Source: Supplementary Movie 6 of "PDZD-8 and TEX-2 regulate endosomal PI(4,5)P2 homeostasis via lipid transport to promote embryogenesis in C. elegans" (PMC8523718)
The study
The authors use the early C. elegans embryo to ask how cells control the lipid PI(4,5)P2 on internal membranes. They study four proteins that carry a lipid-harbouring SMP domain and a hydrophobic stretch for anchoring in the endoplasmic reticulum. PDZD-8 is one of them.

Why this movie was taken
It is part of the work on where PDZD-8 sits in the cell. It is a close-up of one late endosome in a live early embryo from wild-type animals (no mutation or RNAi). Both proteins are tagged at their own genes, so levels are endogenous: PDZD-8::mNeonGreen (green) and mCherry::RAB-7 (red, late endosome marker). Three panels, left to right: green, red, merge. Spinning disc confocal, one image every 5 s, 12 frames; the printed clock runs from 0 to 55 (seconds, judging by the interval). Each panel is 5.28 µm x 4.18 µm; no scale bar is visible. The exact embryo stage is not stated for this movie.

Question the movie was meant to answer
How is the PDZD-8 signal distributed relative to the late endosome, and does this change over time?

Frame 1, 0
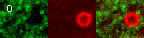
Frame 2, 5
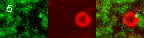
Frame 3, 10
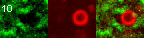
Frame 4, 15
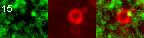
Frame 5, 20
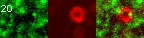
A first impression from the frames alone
PDZD-8 occupies one restricted, long-lived focus on the late endosome instead of coating it. Seen: in almost every frame from 0 to 50 s, one PDZD-8 focus lies on or beside the RAB-7 rim. Its bearing from the endosome's centre changes gradually, while the rest of the rim stays poor and other PDZD-8 patches come and go within one or two frames. The focus persists while the endosome travels more than 1.5 µm, and it follows the reversal between 25 and 30 s. Known: PDZD-8 has an ER anchor, and mammalian PDZD8 binds Rab7-GTP. Inference: this is one ER-endosome contact that retains PDZD-8. RAB-7 lines the whole rim, so RAB-7 alone would not explain a single site; the limit could be ER geometry, a second tether or a lipid patch. At 0 s the focus sits outside the ring's centreline and at 10 s it is weak, so identity between frames is inferred.

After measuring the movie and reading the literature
PDZD-8 sits at one spot on endosome
On the one late endosome filmed in a worm embryo, an ER lipid-transfer protein shows as one main small spot at the edge instead of a full coat for roughly 30 to 45 seconds, which the source paper already shows and reports as its longest example.

First what is missing. This is one endosome (1 of 1) in one optical plane, with no ER marker and no RAB-7 depletion, and no other movie shows PDZD-8. The cause of a single site therefore cannot be tested, and nothing here extends to late endosomes in general.

What is seen is a restricted PDZD-8 signal at the endosome's edge. It is an independent bright spot in 9 of the 11 claimed frames (5 s and 15-50 s), with an unbroken run on the rim from 15 to 45 s. At 0 s the candidate lies outside the ring, at 10 s it is only a weak shoulder, and at 50 s the signal is a streak across the endosome. Over the 8 clear rim frames its bearing drifts about 87 degrees clockwise. The arc covers 11-29% of the rim while RAB-7 covers all of it, and the same measurement finds a coat in Movie 8. 

Chance does not readily give such a path: for frames 2-10, none of 3000 rotated sets and none of 287 stationary circles scored as high, and the result survives errors in the fitted centre. Margins are thin, however, and one stationary circle does beat the score for frames 4-10.

The co-movement claim is weaker than it looks. My correlation of focus and endosome steps failed its control, because windows at other rim angles follow nearly as well. What remains is the reversal at 20-30 s, where the unguided spot moves left and back by 4 pixels as the endosome does, while the surrounding green pattern stays. A dim neighbouring RAB-7 vesicle may reverse too, so shared local motion is not excluded.

The best reading is an ER-late endosome contact rich in PDZD-8; the main rival is an ordinary ER strand lying beside the endosome.

The source paper already reports this. Fig. 6c is this very movie, with arrowheads on the focus from 5 to 50 s, and the text says that puncta occur on a small fraction of late endosomes, often transiently, the longest for up to 45 s. 'Long-lived' thus describes its selected extreme. Fig. 6b marks puncta on three more endosomes, and the model in Fig. 8d draws the contact.

The nearest other paper I opened, PMC7371716, places mammalian PDZD8 at Rab7-dependent ER contacts, as spheres when overexpressed. Supplementary Fig. 6c likewise shows complete rings in COS-7 cells, most simply an effect of protein level. What is left as new is coverage and drift on one endosome, too little for a finding.

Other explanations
1. Ordinary ER strand beside the endosome without PDZD-8 enrichment; about 17%. For: PDZD-8 marks the ER everywhere, equally bright patches occur elsewhere, and the focus merges with larger ER patches at 35 and 45 s. Against: isolated in a dark zone at 15-30 s. Needs an ER marker. 
2. Local cytoplasm carrying both along; about 10% as the whole account, real in part. For: surrounding green moves with them in 35-50 s; a dim RAB-7 vesicle keeps 1.4-1.7 µm away and may reverse too; the co-movement correlation fails its control. Against: at 25-30 s the surrounding green pattern hardly shifts (0-1 px) while focus and endosome move 3.5-4 px. 
3. Successive unrelated patches; about 3% for 15-40 s (p=0.0017, frames 4-9); open for 0, 10, 45 and 50 s. 
4. Bleed-through or clipping; below 1% as a cause: red is a full ring, green is not. 
Separate limit: PDZD-8 elsewhere on the surface, out of the plane or below display threshold, is not excluded.

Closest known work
Nearest: PMC8523718 (source, passages opened): same movie, same focus, same reading. Left as new is only measurement on 1 endosome: rim coverage, about 87 degrees of bearing drift, chance tests. 
PMC7371716 (opened): mammalian PDZD8 in ER subdomains on Rab7 endosomes, needs Rab7-GTP; overexpressed PDZD8 forms spheres round late endosomes and lowers their motility; mitochondria stay beside PDZD8-associated portions of endosomes. Same kind of contact; different cell and protein level. 
Abstract openings only, not opened: PMC8458453 (PDZD8-Rab7 structure), PMC7486383 (protrudin and PDZD8 promote ER-endolysosome contacts), PMC8316374 (SNX19 tether).

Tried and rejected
Step correlation as proof of co-movement: rejected after its rotated-window control. Drift of 120-140 degrees: rejected, since it included the 0 s and 50 s frames; the supported figure is about 87 degrees. Focus at 0 s: rejected, and 10 s is not an independent maximum. Ellipse fit: failed at frame 10, replaced by a circle search. Displaced-trajectory null: too few placements. Fixed-window tracking of the dim vesicle: unreliable. Movie 5 NMY-2 arcs: another protein and mutant, not a repeat. Bleaching: mean green rises from 65.6 to 89.3.

